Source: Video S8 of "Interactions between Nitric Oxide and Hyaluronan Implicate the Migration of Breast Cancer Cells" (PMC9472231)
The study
The authors examine how hyaluronan (HA), a long sugar polymer of the extracellular matrix, reacts with nitric oxide, and test what the two do to attachment, intracellular nitric oxide and migration of triple-negative breast cancer cell lines.

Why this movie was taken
It is one of a set of wound healing (gap) assays. HCC1806 cells transfected with iNOS, an enzyme that makes nitric oxide, were grown overnight in a 2-well silicone insert; removing the insert leaves a cell-free gap. Here the cells were given 1000 µg/mL of 1000 kDa HA in serum-free medium; companion movies show no HA, 100 and 500 µg/mL. Single greyscale panel from an IncuCyte live-cell imager, with no fluorescent marker described. One image every 2 h, from 0 to 22 h (clock at lower right). Scale bar 800 µm; field 2.75 x 2.43 mm.

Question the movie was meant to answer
How do the gap and the cells on either side of it behave over time at this HA dose?

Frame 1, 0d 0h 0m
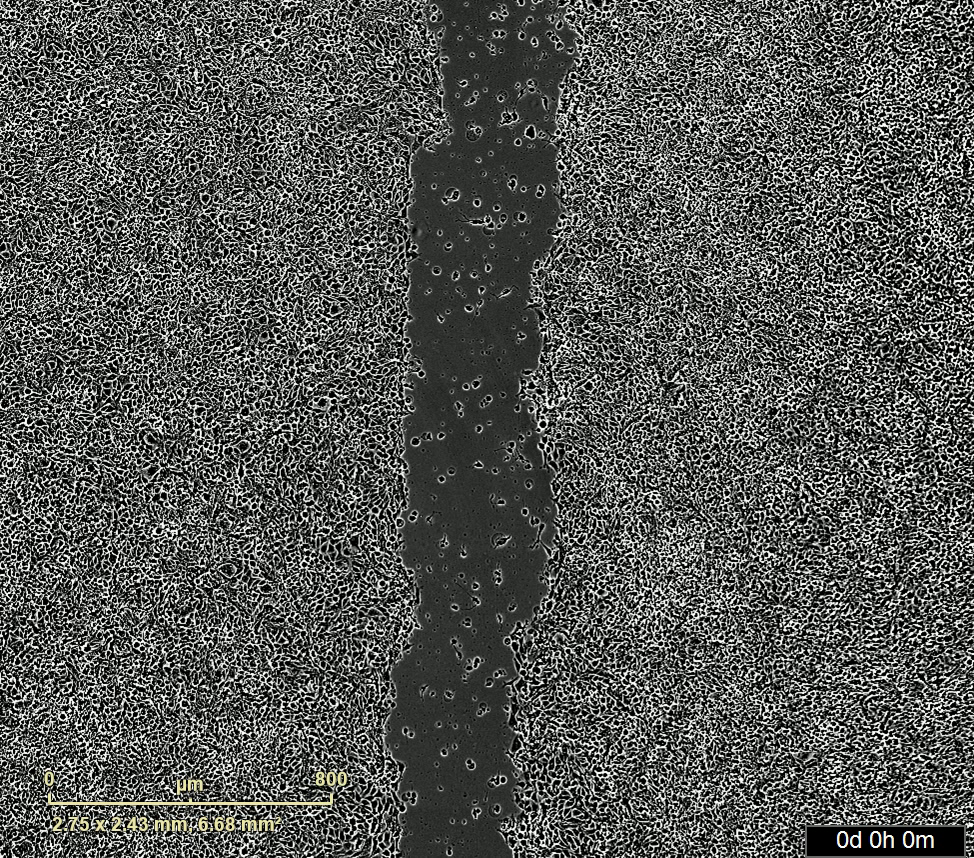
Two confluent sheets of HCC1806 breast cancer cells face each other across a strip of bare substrate, mostly about 300 to 430 µm wide, that the silicone insert kept cell-free. In sheets like these, losing neighbours on one side normally lets edge cells polarise: Rac-driven actin pushes lamellipodia into the space, integrins grip the substrate, and cell-cell junctions pull the followers along. Serum-free medium should limit the contribution of division, so closure would mostly report migration.

Two signals are being tested on that machinery. The transfected iNOS makes nitric oxide from arginine, which in other tumour cells can promote or restrain motility depending on dose. The added 1000 kDa hyaluronan can bind CD44 and RHAMM, may react with nitric oxide, and at this dose probably also thickens the medium and coats cells, which could hinder adhesion.

The sheets have barely begun to respond: cells are tightly packed right up to both margins, and the borders are fairly sharp, with steps probably left by the insert or its removal. A few spindly cells lie in the gap, apparently attached, among many small round bodies that are probably loose or dying cells and debris. Phase-type contrast shows outlines, not nitric oxide or hyaluronan.

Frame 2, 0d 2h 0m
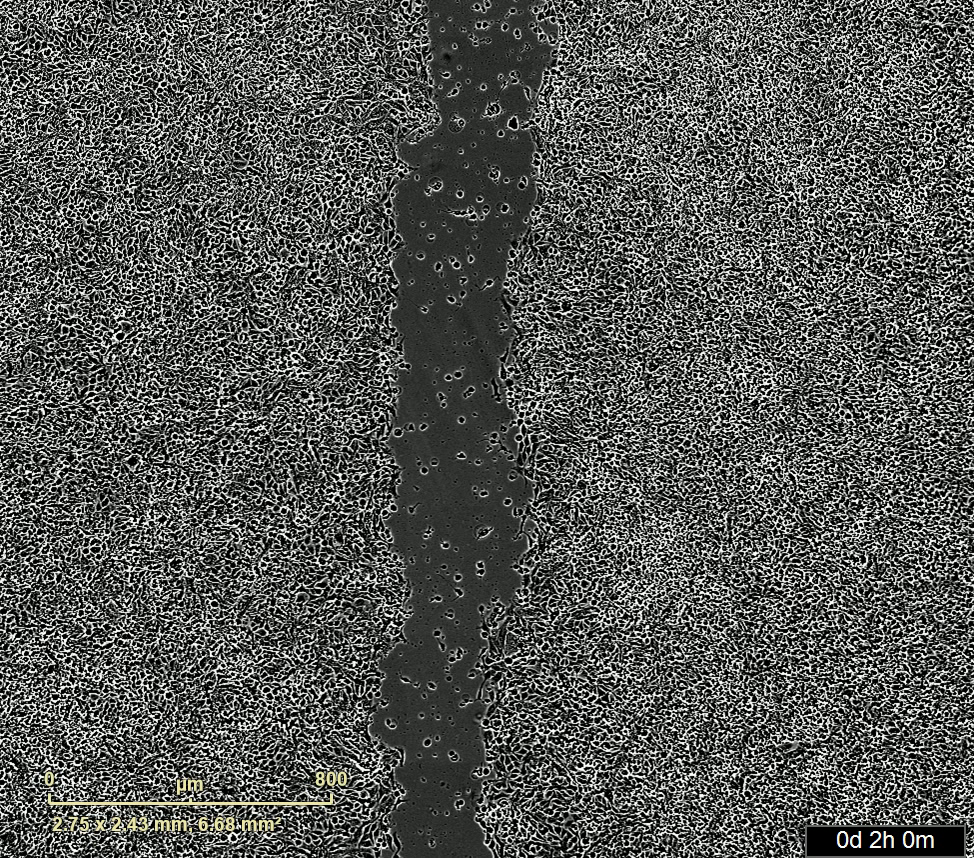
Both sheets have started to migrate, but unequally: cells on the right-hand margin have advanced roughly 25 to 40 µm in many places, while much of the left margin has barely moved. Most of the gap is about 30 to 55 µm narrower. This allows for a shift of the whole view, judged from bodies in the gap that keep their arrangement.

The right-hand edge is now rougher, with elongated cells beside it, as expected if free-edge cells are polarising and gripping the substrate. On the left, one lobe juts into the gap just below the original step, and cells behind that margin look looser and more elongated, probably as they spread and rearrange. Two hours is too short for division to explain this, so spreading and crawling are likelier.

Many round bodies stay put, so they are probably stuck down rather than floating. This hyaluronan dose clearly does not block early movement; whether it slows it needs the companion movies.

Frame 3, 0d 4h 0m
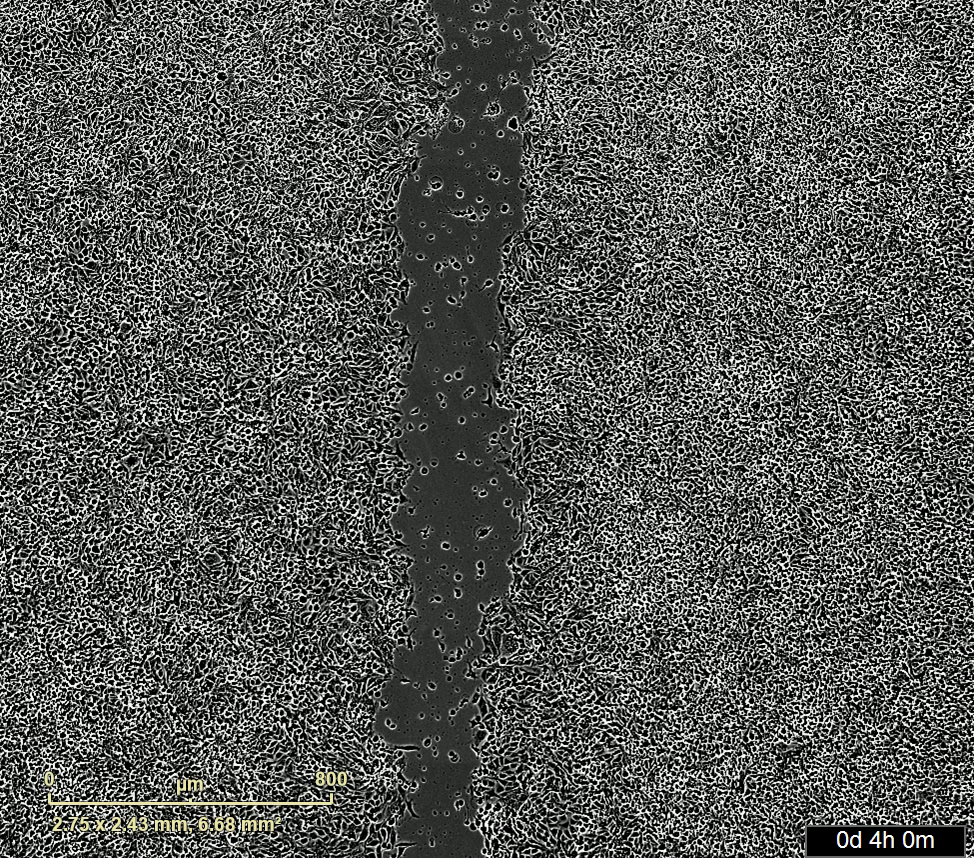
Both sheets are now closing the gap: the left margin, which lagged before, has begun to advance, and the right keeps coming. Edges have moved roughly 15 to 35 µm in many places, against attached bodies that hold their positions, leaving much of the gap about 225 to 340 µm wide. Progress is patchy, with some stretches nearly still.

The clearest change is at the left-hand step, where cells have filled the notch beneath it and turned the corner into a slope. Cells could enter this recess from two sides, which probably helped; an actin cable pulling it smooth is possible but not visible.

Several rows behind both margins, cells look larger, looser and more elongated, many pointing toward the gap. The response has therefore spread backward from the front, probably as leaders pull on followers through junctions and relieve crowding. Isolated spindly cells in the gap have hardly moved, so closure comes from the sheets.

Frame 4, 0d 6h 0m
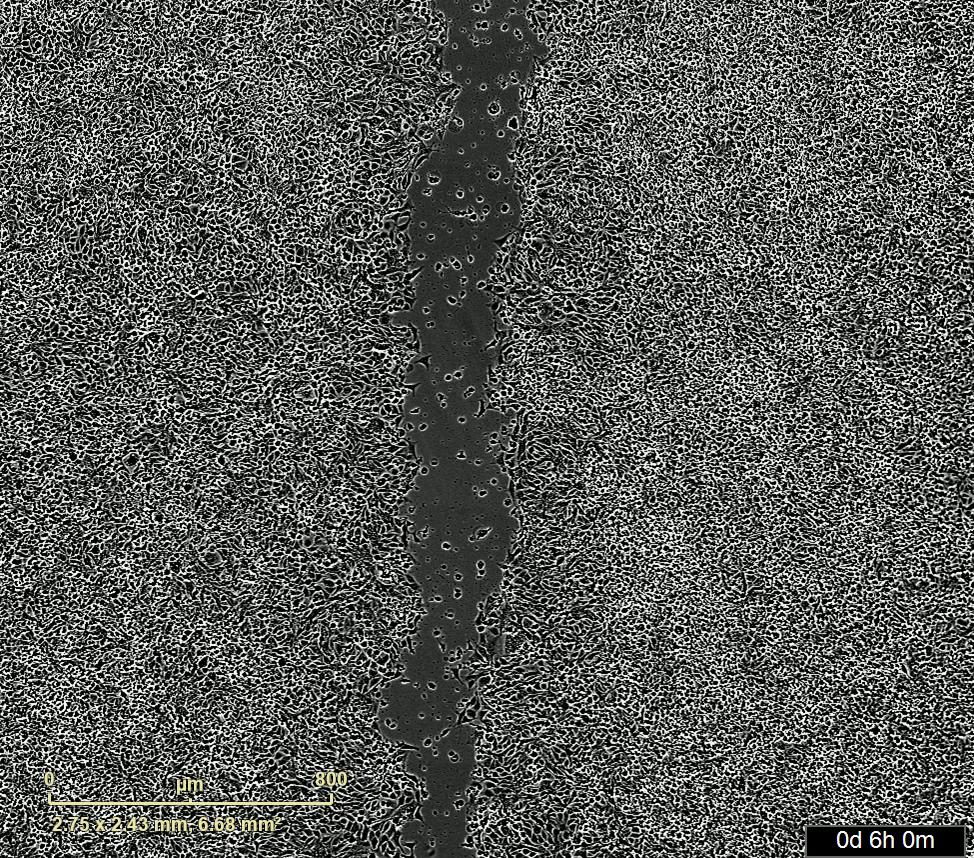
The sheets keep closing the gap, and the left one now does more of the work. Its margin has advanced roughly 25 to 40 µm in many places, against about 10 to 25 µm on the right, while attached bodies between them hold position. Most of the gap is now about 130 to 315 µm wide. The left side's slow start was therefore a delay, not an inability to migrate in this hyaluronan.

Individual edge cells on both margins now extend angular, pointed bodies into the space, as probable leaders pulling against their neighbours. Several rows behind the left front, cells look larger and looser, consistent with spreading as crowding eases, while cells deep in the right sheet stay tightly packed.

Some recesses persist, including a narrow cleft on the left and a broad bay lower down, as the margins beside them advance. That weakens the idea that recesses fill preferentially or that an actin cable smooths the edge; local crawling fits better.

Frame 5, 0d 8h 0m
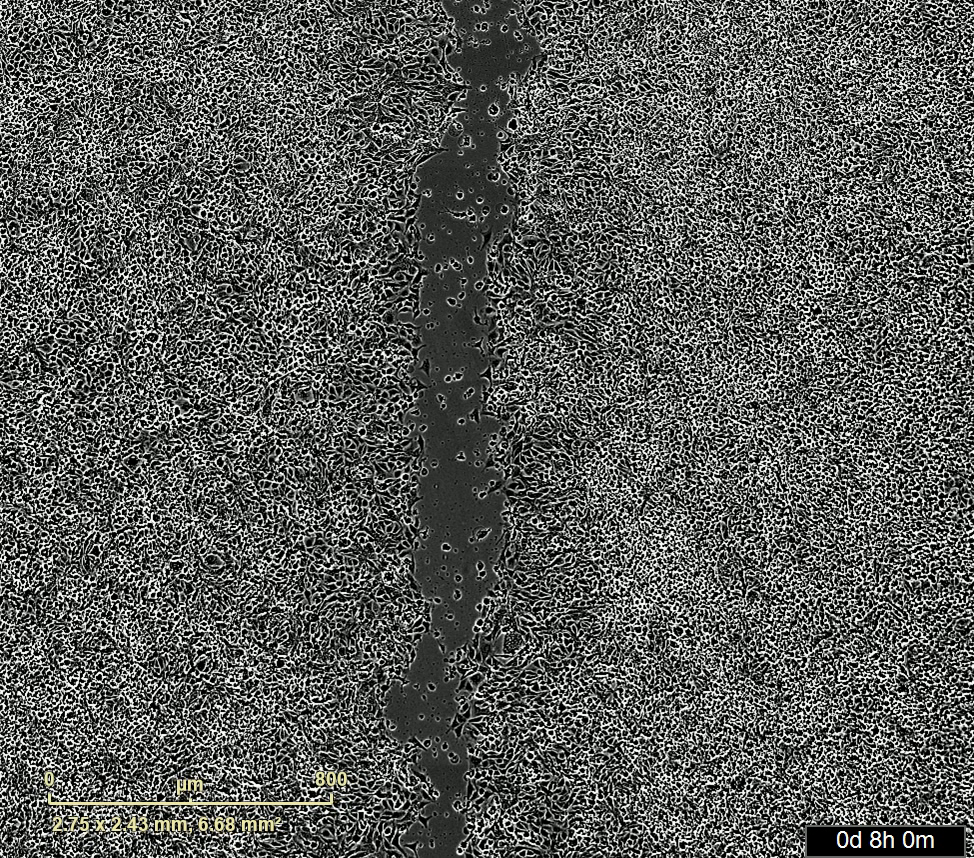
The two sheets are now advancing at more similar rates, roughly 15 to 30 µm per side over much of their length, leaving most of the gap about 95 to 275 µm wide. Steady progress of about 10 µm per hour fits sustained crawling, with no sign yet that this hyaluronan dose or the lack of serum has stalled migration.

Control still looks local. Near the upper narrowing, the right margin has moved about 45 to 55 µm, while a recess just above it has hardly moved. A pointed cell on the right has pushed about 40 µm forward as a probable leader, yet one on the left has nearly stayed put while its sheet came up around it, so a pointed shape does not guarantee speed.

At the upper left, a thin cell lies stretched along a smooth, concave edge, suggesting tension there; an actin cable remains only a guess. The left cleft and lower bay have shrunk but persist. Larger, elongated cells still lie behind both fronts, so followers probably keep spreading as leaders pull.

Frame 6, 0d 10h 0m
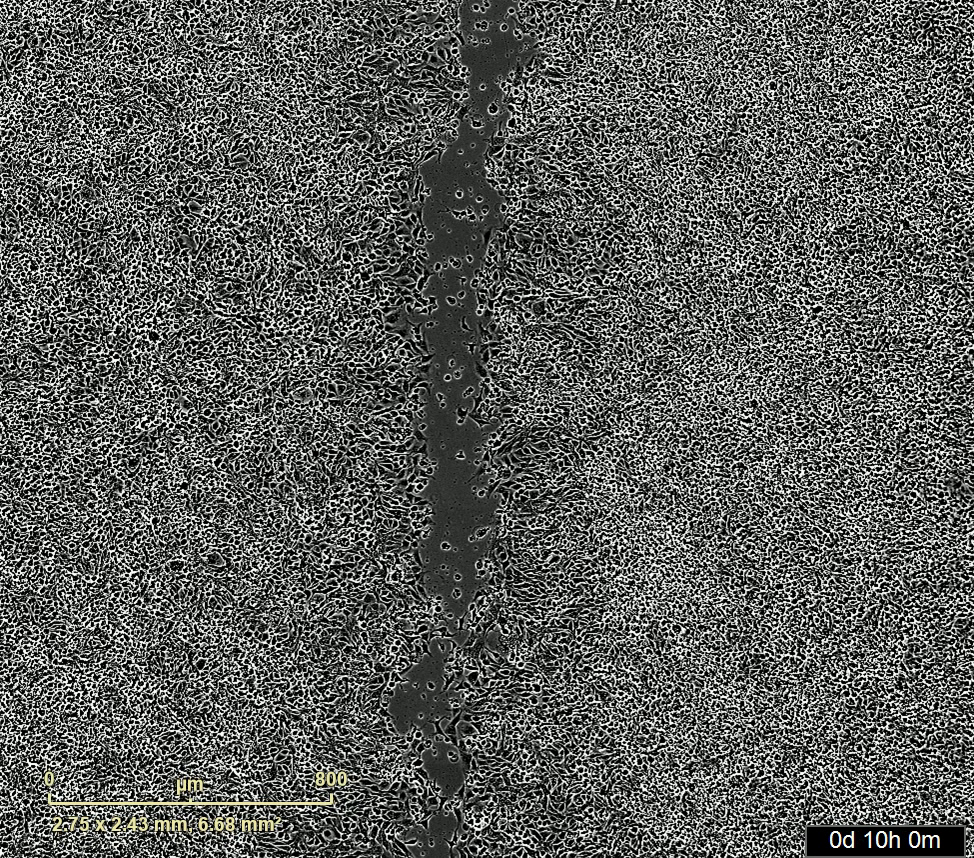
The two sheets have made their first contacts, so the single open strip is breaking into a long upper stretch and smaller pockets below. Cells meet, or nearly meet, just above the lower bay, between that bay and the pocket beneath it, and again lower down. These were among the narrowest places, so closure seems to follow local starting distance and crawling speed. Whether the cells are forming junctions cannot be resolved here.

Elsewhere both margins keep moving at roughly 20 to 40 µm per side in many places, with no obvious slowing, leaving much of the upper gap about 100 to 215 µm wide. The left wall of the lower bay has hardly moved, however. A few angular cells on the right project beyond their neighbours, one apparently separated from the sheet, so cohesion at the front is probably loose. Elongated cells extend further behind both fronts, suggesting that followers are still being recruited.

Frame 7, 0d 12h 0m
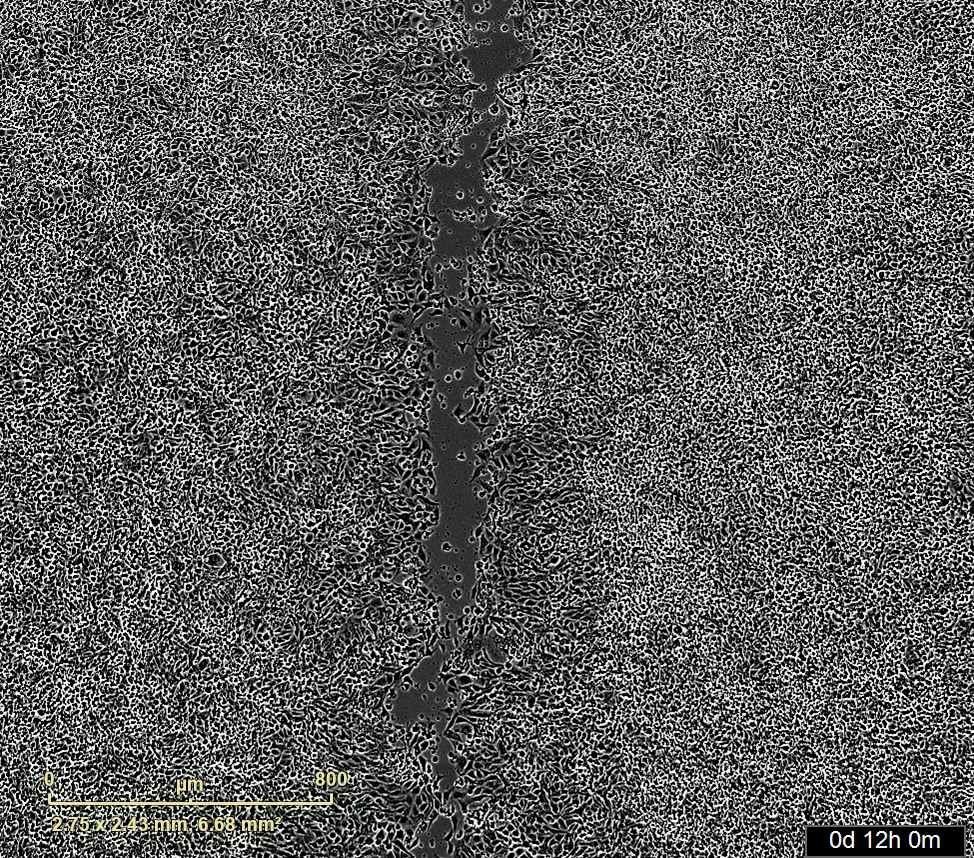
Both sheets are still migrating inward, at up to about 35 µm per side in places, so much of the longer open stretch is now about 80 to 165 µm wide. Attached bodies in the gap keep their positions. Averaged along the margins that still face bare substrate, however, advance eased to roughly 7 to 8 µm per hour per side from 10 to 11 before. One interval cannot say whether cells are tiring, are held up where fronts have met, or are simply varying, and neither nitric oxide nor hyaluronan effects can be separated here.

Near the top, the left sheet has advanced enough to almost pinch off the upper end of the gap, and the pocket below the bay has lost about half its width. Yet thin bare slits still run above and below the bay, so the contacts I described at 10 h were incomplete or did not hold; crawling cells may touch and rearrange before sealing.

The bay's left wall again moves only about 10 µm, so local lag persists. On the right, elongated followers point toward the gap for hundreds of micrometres behind the front, consistent with continued pulling from ahead.

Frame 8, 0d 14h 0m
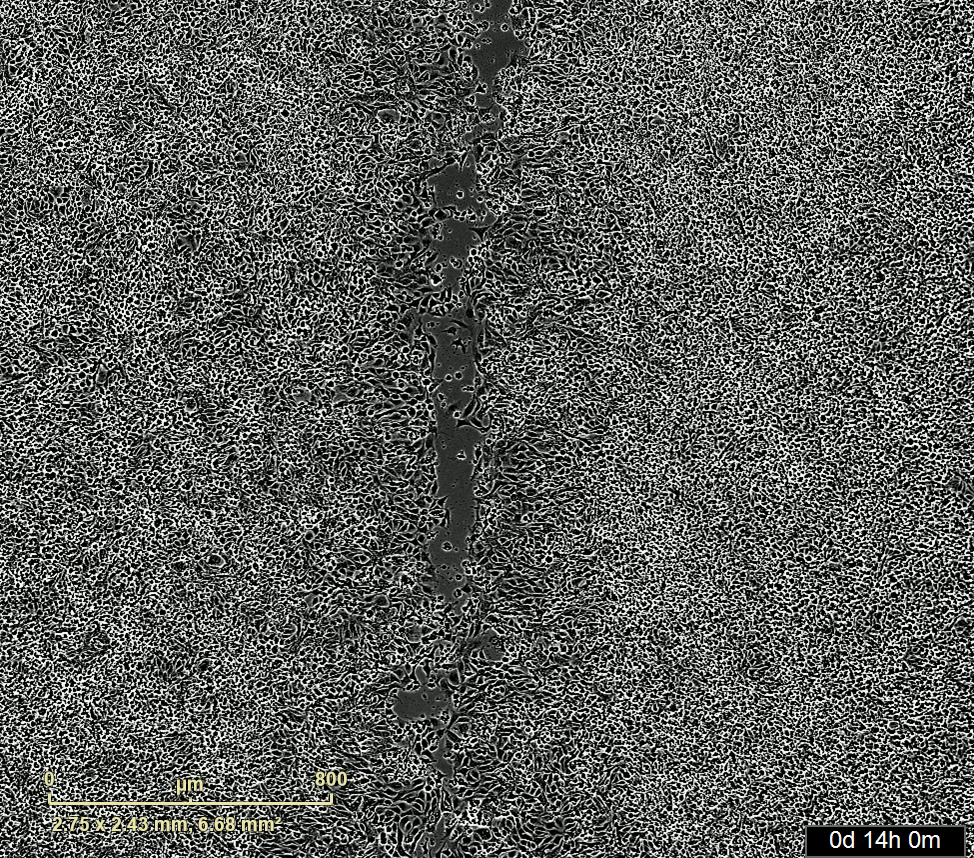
The sheets have bridged the gap in several new places, so only about 40 to 45% of its length is still open, against roughly two thirds at 12 h. In the upper half, cells have closed most of the neck below the topmost pocket and joined again just above the star-shaped cell, cutting the long strip into separate pockets. Below, the contacts now look more secure: the slit above the lower bay is filled with cells across its width, and the bay has lost its tapered top. Its left wall has hardly moved, so it is filling mainly from above.

The longest open stretch is now about 70 to 120 µm wide. Its margins advanced unevenly, from almost nothing to about 35 µm, but the average pace is back to about 9 to 11 µm per hour per side, so the dip at 12 h was not the start of a stall. On the right, elongated cells project as a pointed group, probably leaders. Near the stretch's upper end, a newly elongated cell lies beside the star-shaped one; it either crawled in or spread from a rounded state.

A few hundred micrometres behind the left front, pale flat patches have become clearer, either very spread cells or thin spots. Forward pulling may be stretching the sheet faster than cells redistribute.

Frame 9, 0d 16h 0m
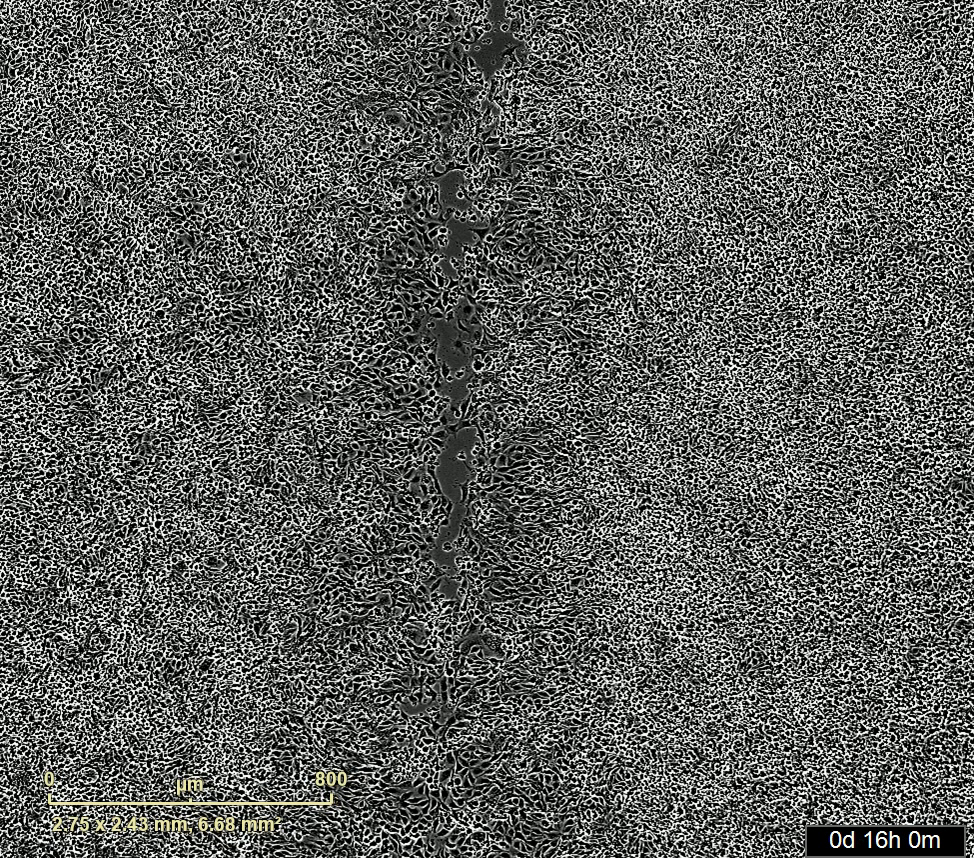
Cells from the two sheets now meet across much of the gap, and the longest open stretch has split into smaller pockets. The bridge formed where the pointed right-hand group projected at 14 h, consistent with leaders making early contact. Below, cells have covered nearly all of the lower bay, leaving small slits, and closed the pocket beneath it. Near the top, another slit has filled.

Closure rates differ locally: the tapering part below the new bridge narrowed from about 75 to 45 µm, while the widest part beside it remains roughly 85 to 100 µm wide. Averaged over the margins still open, the sheets keep their earlier pace of about 11 µm per hour per side. The smooth, curved pocket margin could reflect edge tension, but no actin is visible.

The star-shaped cell seems to have spread: a dark central body, probably its nucleus and the thicker cytoplasm around it, sits at the same place inside a broad, thin skirt, and similar flat cells border the pocket around it. Spreading therefore probably contributes to closure as well as crawling. One pale patch behind the left front persists, while its neighbour has disappeared, so some of these patches may be transient rather than signs of progressive overstretching.

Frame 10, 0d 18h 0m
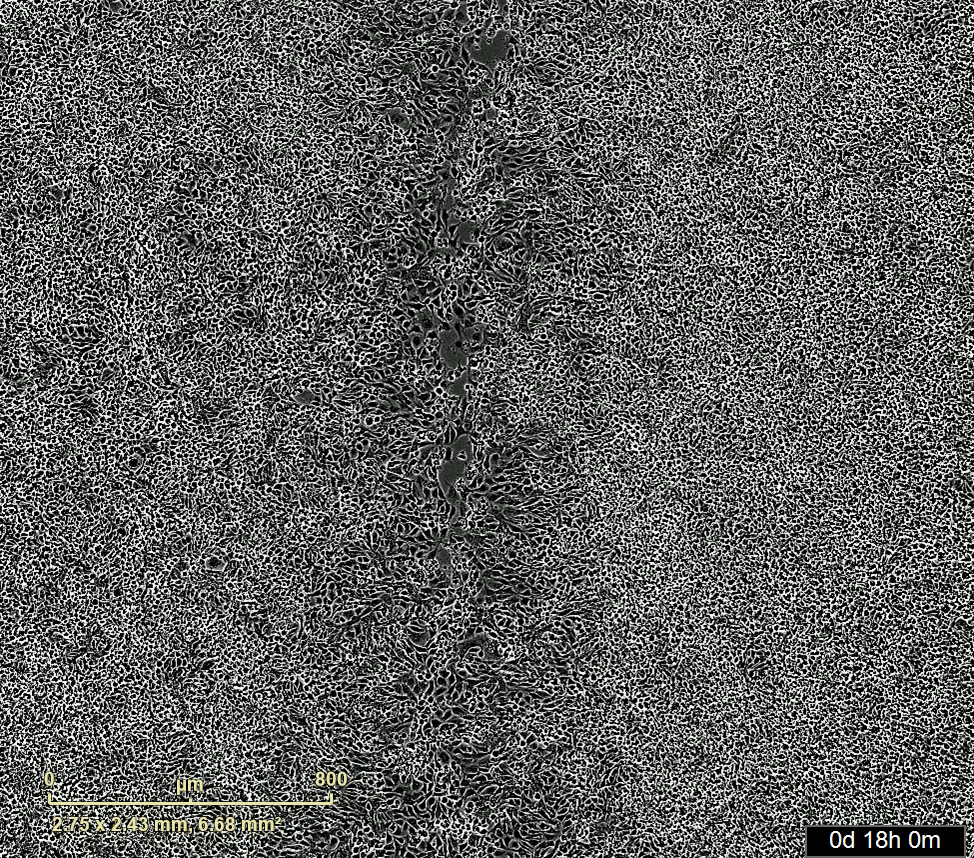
The two sheets have joined along most of the former gap, and crawling and spreading cells are sealing the pockets between them. The tapering opening below the largest pocket is now filled with cells, apart from a remnant about 60 µm long, and the pocket itself has narrowed from about 100 to 75 µm. The upper pockets have also shrunk, one almost to a slit. Narrow ends have closed before wide middles, probably because cells arrive from several sides over a shorter distance. Edge tension could help, but no actin cable is visible.

Inside the largest pocket, a bright attached body has kept its position while the cells close around it.

Contact has not yet returned the tissue to its packed state. On the right, elongated cells still fan toward the seam, and large, loosely arranged cells occupy the former lower bay. A curved, pale, very flat area, probably one or more broadly spread cells, persists just above the bay on the right side of the seam. These cells probably covered the substrate by spreading, with crowding still to be restored. Closure therefore continues at this hyaluronan dose.

